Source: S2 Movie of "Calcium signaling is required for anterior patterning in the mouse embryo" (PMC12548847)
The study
The authors film calcium in live mouse embryos dissected at stages from E0.5 to E5.5 and, at E5.5, use drugs that block the calcium pump SERCA to ask whether calcium activity matters for migration of the distal visceral endoderm.

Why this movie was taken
It is the E1.5 part of the stage series, with imaging begun at the 2-cell stage. Untreated embryos in culture carry the ubiquitous calcium reporter GCaMP6f (brighter when calcium rises); the caption gives the cross as GCaMP6f:mTmG, but no membrane-tdTomato panel is labelled. Panels, left to right: EGFP-GCaMP6f (blue-purple to magenta; no colour key given), brightfield, and the overlay. Confocal (LSM 880). Short bursts (caption: every 10 s for 5 min) are repeated every 20 min. The top-left clock gives seconds within a burst and the bottom-right clock gives total minutes (0 to 780), so the movie is not continuous. The file has fewer distinct frames than 10 s steps would give, so the displayed step may be longer. Scale bar 25 µm.

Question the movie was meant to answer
Does the calcium signal in the cells change over time at this stage and, if so, when and where?

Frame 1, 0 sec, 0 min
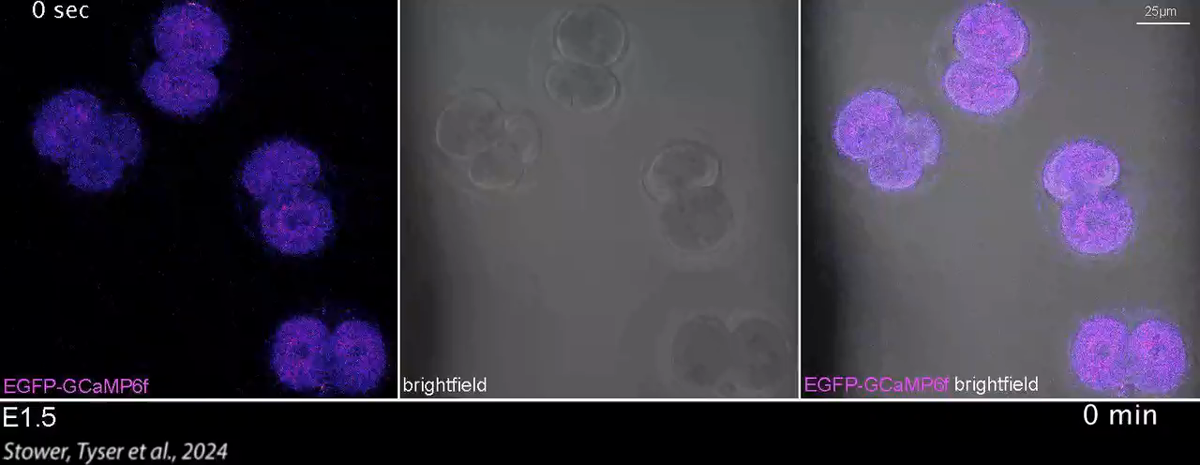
These are cleavage-stage mouse embryos, most still at the 2-cell stage: large blastomeres, each pair held in a zona pellucida, that divide without growing. Cytosolic calcium is normally kept low by pumps, including SERCA, which loads the ER. Opening IP3 receptors releases that store as a transient, and pumping then restores the baseline. In mouse eggs, fertilisation triggers repeated calcium spikes that stop around pronuclear formation, and transients have been reported around the first mitosis. What the following cleavages do is less settled, so the bursts test for spikes lasting tens of seconds, while the 20-minute repeats follow the embryos through later divisions. Spikes falling between bursts would be missed.

For now the blastomeres appear to be at a resting level. GCaMP6f is fairly even across all four embryos, with no cell standing out as much brighter; the fine speckle is probably detector noise, and one frame cannot establish a baseline. Several blastomeres in the lower two embryos have a dimmer round centre, probably an interphase nucleus that largely excludes the reporter. Three embryos show two cells, while the leftmost has one larger and two smaller profiles, so one of its blastomeres has probably divided ahead of its sister; such asynchrony is common in mouse.

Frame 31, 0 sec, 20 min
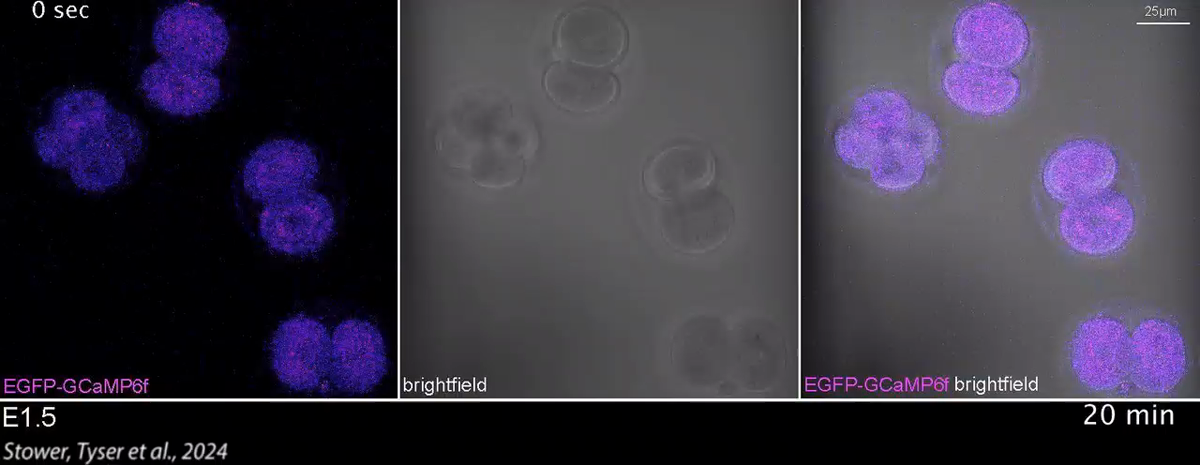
The leftmost embryo has probably reached the 4-cell stage. Its larger blastomere stayed undivided through the first burst, and by 20 min the embryo shows about four similar, rounded profiles, so the lagging sister most likely divided in the unfilmed gap. This supports the earlier reading of asynchronous second cleavage, though a focal shift could have brought a hidden cell into view.

No blastomere fired a calcium transient in the sampled first burst: GCaMP6f stayed at a similar low level in every embryo, as expected if pumps were holding cytosolic calcium near rest. The larger blastomere was slightly brighter than its neighbours throughout, more like a steady difference in depth or cell thickness than a spike. Any transient accompanying its division would have been missed.

The other three embryos remain at two cells. Their dim nuclear centres are less distinct at 20 min, which could mean nuclear envelope breakdown before mitosis, but a change of focal plane explains it equally well.

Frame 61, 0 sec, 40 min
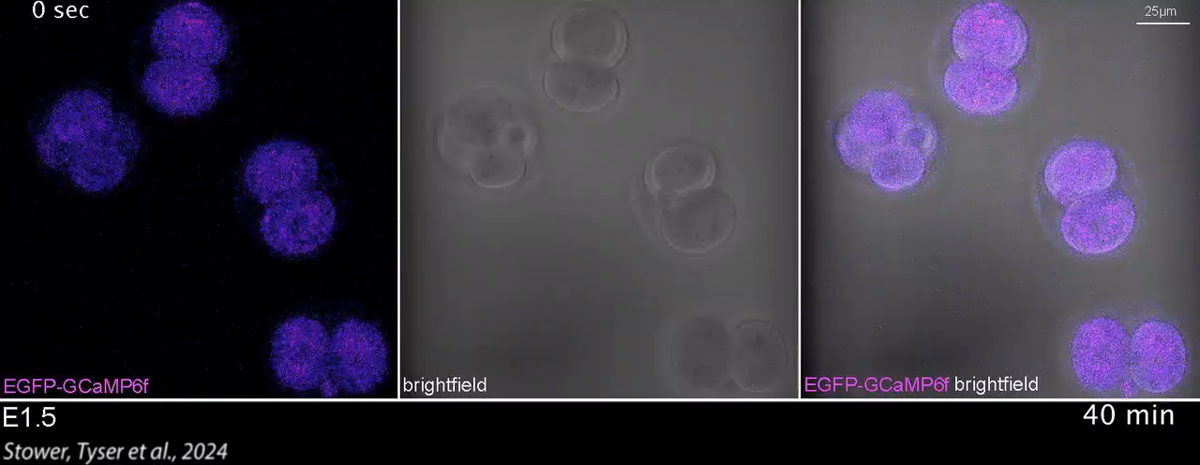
The three 2-cell embryos are still in interphase and show no calcium transient. Through the second burst GCaMP6f stayed near its starting level in every blastomere, with only frame-to-frame flicker and no rise lasting across samples or spreading through a cell. This fits calcium being held near rest between divisions, though spikes in the unfilmed gap remain possible.

The lower blastomere of the right-hand embryo repeatedly showed a dim round centre during the burst, probably an intact nucleus. That weakens my suggestion of nuclear envelope breakdown at 20 min; noise or focus is likelier.

The leftmost embryo keeps the arrangement of a 4-cell embryo. Two brighter blastomeres lie in the focal plane and two paler ones partly behind them, one of which carries a small sphere, perhaps a polar body. The broad upper mass is one in-focus cell overlapping a deeper neighbour, as expected when four cells pack in three dimensions inside the zona.

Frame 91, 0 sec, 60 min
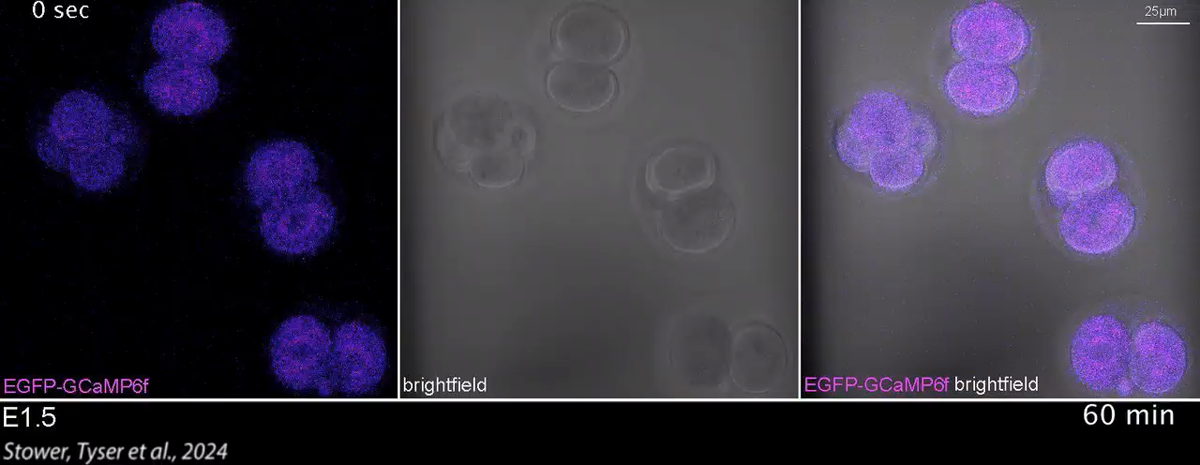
Calcium stays near rest through the third burst. No blastomere brightens and recovers on its own, and the slight difference between burst starts and later samples affects all the embryos together, so it is more likely an imaging effect than a shared calcium rise. Three sampled bursts have now passed without a spike, which suggests that long interphase stretches at this stage are quiet, although brief or unsampled transients remain possible.

The three 2-cell embryos have not divided. A dim round centre persists in the lower blastomere of the right-hand embryo and is clear again in the lowest embryo at 60 min, consistent with intact nuclei that largely exclude GCaMP6f. The right-hand embryo's upper blastomere has a more angular brightfield outline, but without rounding or a furrow I would not call this mitosis.

In the leftmost embryo the two in-focus and two deeper blastomeres keep their places, including the one beneath the small sphere, so the 4-cell arrangement has been stable since 20 min.

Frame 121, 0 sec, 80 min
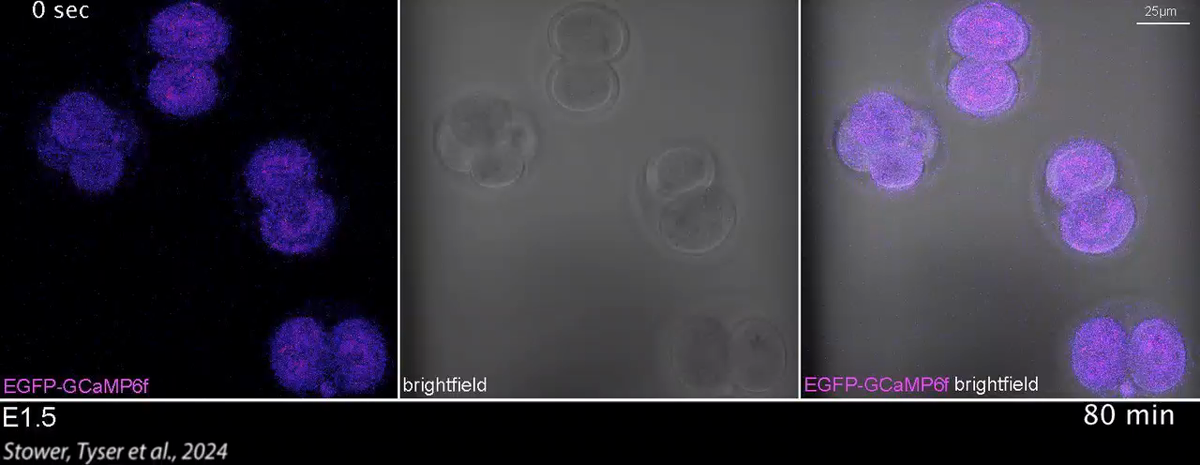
The blastomeres stay calcium-quiet through a fourth burst: none brightens alone and recovers over successive samples, and no wave crosses a cell or passes between sisters. Calcium release and removal therefore seem balanced near rest, although this reporter could miss very small or local releases.

One surface event does occur. In the right-hand embryo a small lobe, about 7 µm across by 270 seconds, rounds up at the cleft between the two blastomeres over a few minutes of the 60 min burst, and it is absent at 80 min. It could be a bleb, in which cortex and membrane detach briefly and then retract, or a polar body drifting through the focal plane. Neither blastomere brightens with it, so no cell-wide calcium rise accompanies it.

The 2-cell embryos still have no cleavage furrow. The right-hand embryo's lower blastomere again shows a dim centre partly ringed by brighter cytoplasm, consistent with a nucleus. A long wait is expected, because the mouse 2-cell stage lasts most of a day, includes a long G2 and is when the major wave of embryonic genome activation occurs. The leftmost embryo shows no new division, and its slightly lower GCaMP6f is steady, so it may reflect depth or reporter amount rather than lower calcium.

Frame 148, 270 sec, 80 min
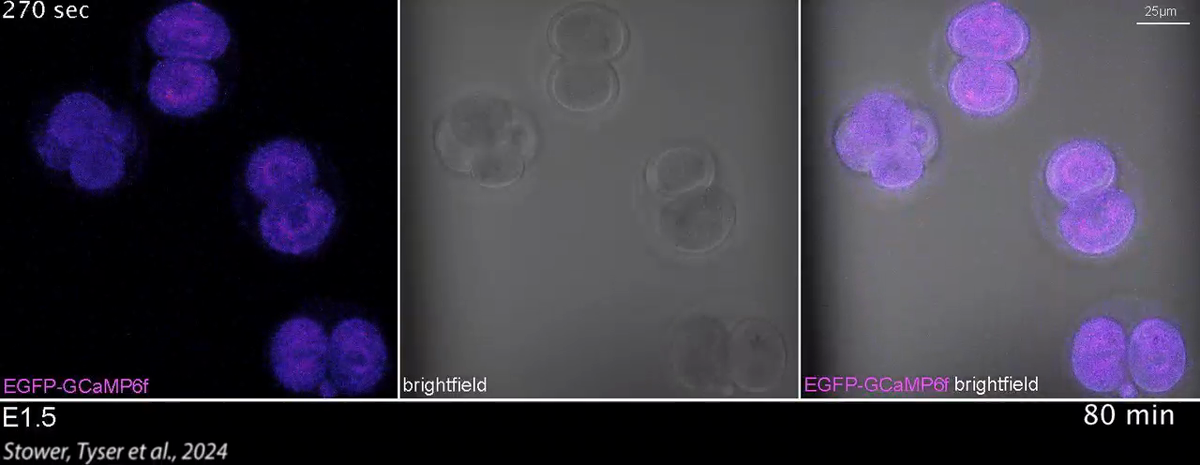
The blastomeres hold calcium near rest through a fifth burst. From 0 to 270 seconds GCaMP6f only flickers from sample to sample; no cell rises and recovers, and neither partner in a 2-cell pair brightens ahead of the other. The silence is becoming more informative. After fertilisation, mouse eggs typically spike every 10 to 20 minutes or so, for about a minute each time. Repeated spiking at that pace should probably have been caught by now in at least one of four embryos, so these cells have probably left that egg-like pattern, although rare or division-linked transients could still fall in the gaps.

The 2-cell embryos form no furrow. The right-hand embryo's lower blastomere keeps its dim centre, still consistent with an intact interphase nucleus. The leftmost embryo's lower lobe also has a faintly dimmer middle in several samples. If that is a nucleus, this daughter has re-entered interphase, and the lobes are whole blastomeres rather than fragments, which modestly supports the 4-cell reading.

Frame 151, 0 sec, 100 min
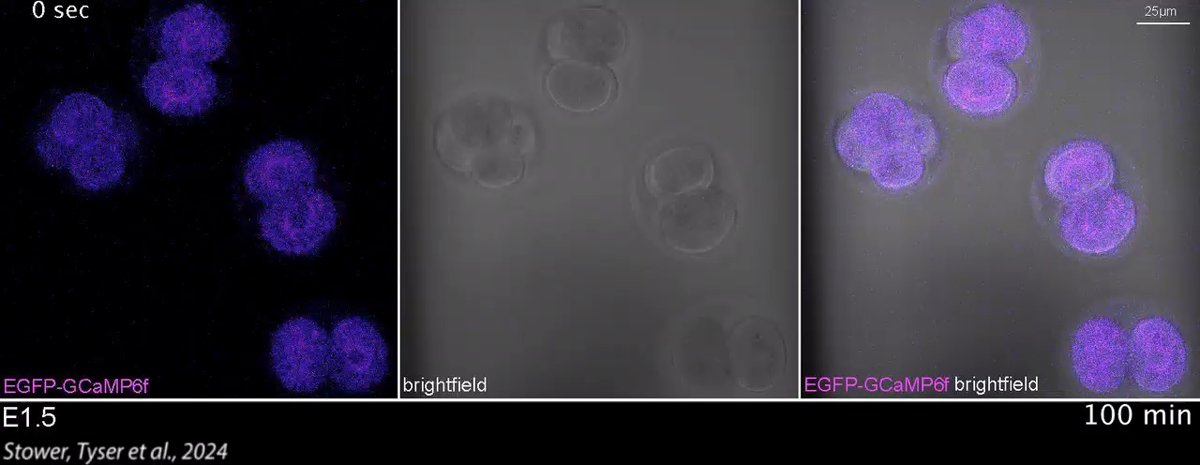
The top embryo may have started its second cleavage during the unfilmed gap. At 80 min its upper blastomere was one broad, evenly labelled oval. It now shows a narrower, brighter body with a paler lobe along one side, and brightfield suggests a boundary between them. Two daughters at different depths would look like this, which would make it a 3-cell embryo, but rotation or a tilted cell could too. Its sister is still a single rounded cell with a dim centre, probably an interphase nucleus, so any division would be asynchronous.

No blastomere is distinctly brighter than the rest as this sixth burst begins, so any calcium transient linked to such a division has either ended or never occurred; the gap hides which.

The right-hand and lowest embryos remain at two cells, and the leftmost keeps its cluster of lobes. The grainier GCaMP6f signal is shared by all the embryos, so it is probably noise rather than calcium release.

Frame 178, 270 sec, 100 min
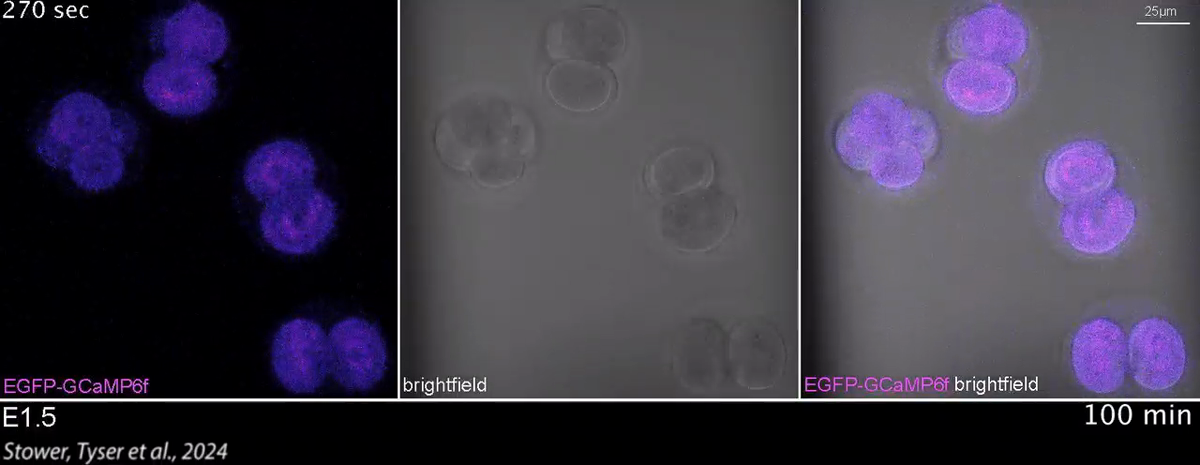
The blastomeres keep calcium near rest through the sixth burst. Between 0 and 270 seconds no cell brightens and recovers, and no rise spreads within a cell or to its sister. The early loss of grain occurs in all four embryos together, so it is an imaging change, not shared calcium clearance.

The top embryo's upper blastomere keeps its brighter body and paler side lobe, with no visible furrow deepening. This argues against catching cytokinesis in progress, but a few minutes cannot separate a finished division from one tilted cell, so the 3-cell reading stays tentative. If it did divide, the new daughters have no detectable calcium activity afterwards. Its sister's dim centre is less distinct by the end; without rounding or a furrow, this is weak evidence for nuclear envelope breakdown.

The right-hand and lowest embryos stay at two cells, with dim centres still visible in several samples, consistent with interphase nuclei. The leftmost embryo keeps its lobes.

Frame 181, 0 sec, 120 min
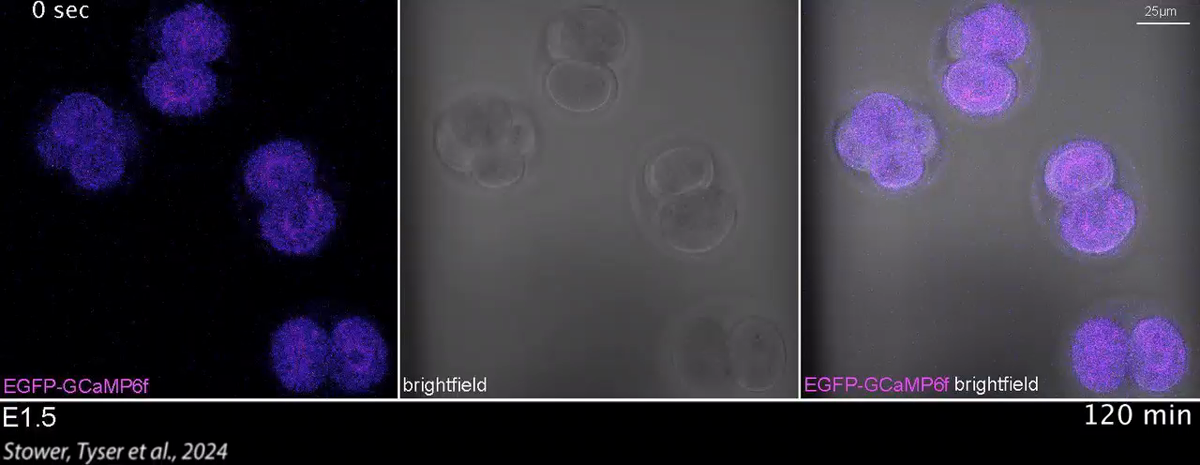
The views shown at 120 min give no new information about the blastomeres, because the burst repeats the one shown at 100 min down to the grain in each cell. Four living embryos could not hold every outline and every speck of GCaMP6f noise fixed for 20 minutes, so this is the same moment shown twice. It cannot be counted as another calcium-quiet burst, nor as proof that nothing moved in the gap.

What the repeated view shows is the state already seen at 100 min: GCaMP6f similar across all four embryos, no cell standing out from its sister, and dim centres in the top embryo's lower blastomere, the right-hand embryo's lower blastomere and one cell of the lowest embryo. These may be interphase nuclei, or cleared spindle regions if a cell is already in mitosis. The persistence of the top embryo's brighter upper body and paler side lobe likewise does not strengthen the 3-cell reading.

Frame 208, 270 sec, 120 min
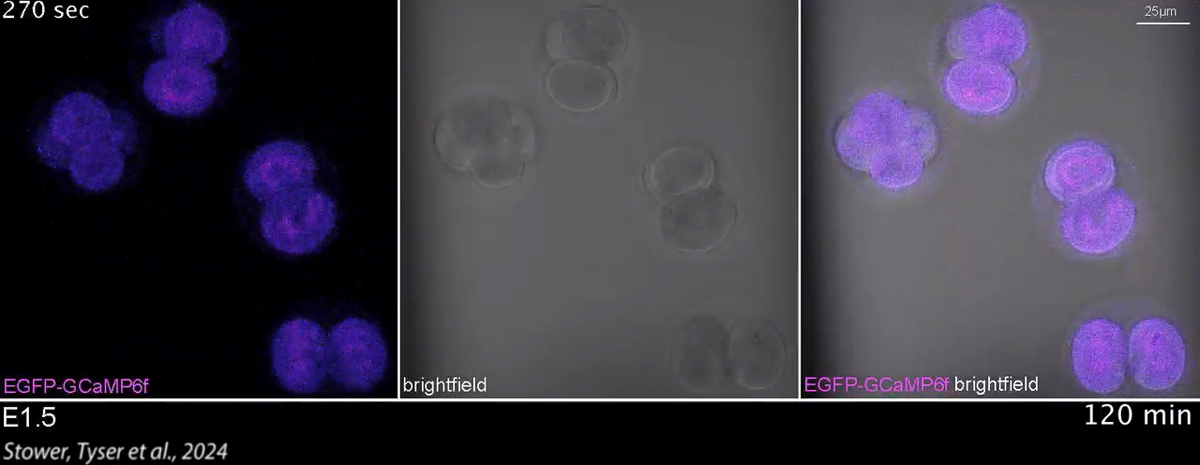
The blastomeres still show nothing that can be dated to 120 min, because this burst continues as a repeat of the 100 min one. Its flat GCaMP6f from 0 to 270 seconds is the same quiet stretch already described: no cell rises and recovers, and nothing spreads to a sister.

The pattern inside the right-hand embryo's lower blastomere is still informative about that earlier moment. Brighter cytoplasm curves in a U around a dim centre and stays in place for the whole burst. A calcium wave would cross the cell or fade, so this is more likely the distribution of reporter-containing cytoplasm around a nucleus or a spindle, which both exclude much of the surrounding cytoplasm.

Independent bursts therefore cover the first 100 minutes or so, all with a quiet baseline and no cleavage furrow caught in progress. Anything the embryos did between about 105 min and the next new view is unseen.

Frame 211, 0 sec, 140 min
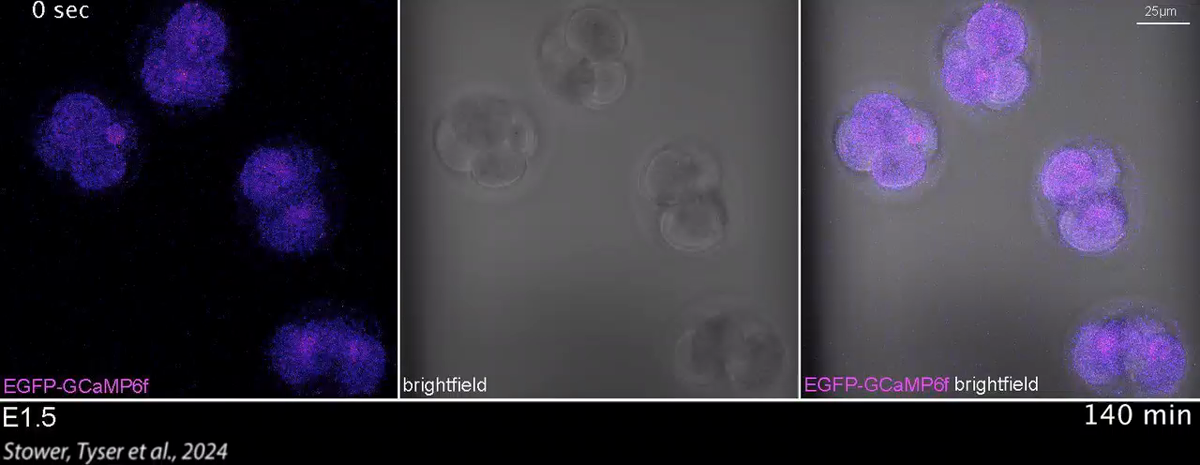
Second cleavage has probably swept through the remaining 2-cell blastomeres in the unseen interval. Since the 120 min burst repeated the 100 min one, that interval may be about 35 minutes long. The top embryo's single lower blastomere is replaced by two smaller lobes, and with the upper cell's side lobe this makes about four cells. The right-hand embryo's upper blastomere is now a rounder, smaller body beside a paler lobe, and its lower half is smaller and dimmer, with a disc-like body overlapping it in brightfield, as two stacked daughters would look. The lowest embryo's two separate ovals have become a clustered, overlapping mass. Rotation or a focal shift could mimic one such change, but less easily all three.

In mouse the second mitosis lasts 60 to 80 minutes [PMC5575289]. Cells that divided in this interval had therefore probably entered M phase by about 80 min, so several dim centres at 100 min were more likely spindle regions than interphase nuclei.

A small sphere on the leftmost embryo, no brighter than its neighbours before, now has about twice their signal, while its blastomeres barely change. Patches are also brighter in the lowest embryo. These could be local calcium, concentrated reporter or overlapping cytoplasm, and any calcium rise during the divisions was missed.

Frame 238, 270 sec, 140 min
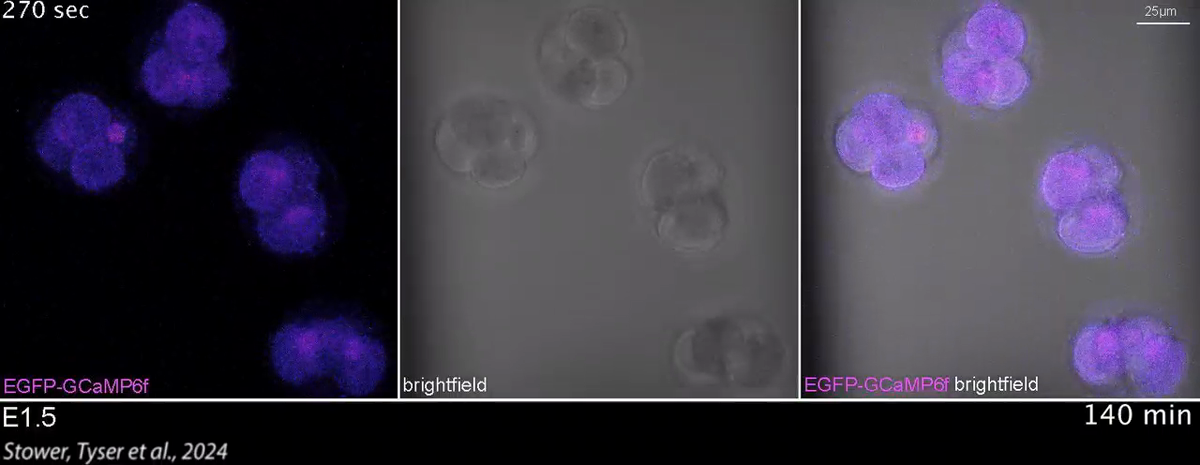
The blastomeres show no calcium transient in this burst, even though several have probably just divided. The brighter patches in the right-hand and lowest embryos stay in roughly the same places until 270 seconds, without a clear rise, decay or spread, so overlapping cells or reporter-rich cytoplasm probably explain them.

The exception is the leftmost embryo's small sphere, which starts the burst at about twice its neighbours' displayed signal and climbs by roughly another 15% by 270 seconds, while the blastomeres beside it stay level. It is probably a polar body, the tiny non-dividing product of meiosis. Failing pumps or a leaky membrane could let its calcium climb and stay high; concentration of reporter as it shrinks, or a slow focal drift, could look similar.

The top and right-hand embryos keep their new arrangement of lobes and no furrow deepens, so any divisions there were probably over before the burst. A dimmer centre, intermittently visible in the leftmost embryo's lower cell and the top embryo's uppermost cell, fits interphase nuclei. The lowest embryo's cell number remains uncertain.

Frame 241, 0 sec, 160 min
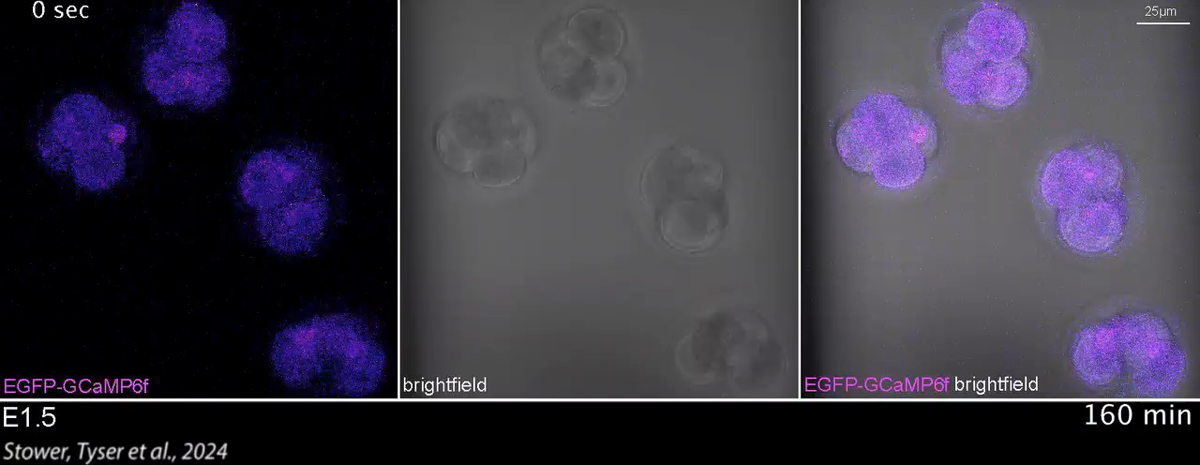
The blastomeres seem to be settling after second cleavage, with calcium still near rest. Over the unfilmed 15 minutes, the right-hand embryo's upper cell became less rounded and the paler lobe beside it more evident, as expected if two daughters were relaxing from mitotic rounding and pressing together. In its lower half, the brighter zone where two profiles overlap has become more disc-like, as if a second daughter were beginning to show from behind the first. A shift in focus could contribute to both.

The broad GCaMP6f patch in the upper cell is now a smaller spot where cell and lobe meet. It could be reporter-rich cytoplasm near the division site, or a trapped polar body. With no samples in the gap, a fading calcium rise cannot be excluded, but no whole cell has brightened.

The leftmost embryo's sphere is brighter than at 140 min, so whatever raised its signal has persisted rather than recovered as a transient would. The lowest embryo's left-hand patch also persists in place, favouring a stable feature such as reporter distribution or overlap. The top embryo's lobes are unchanged.

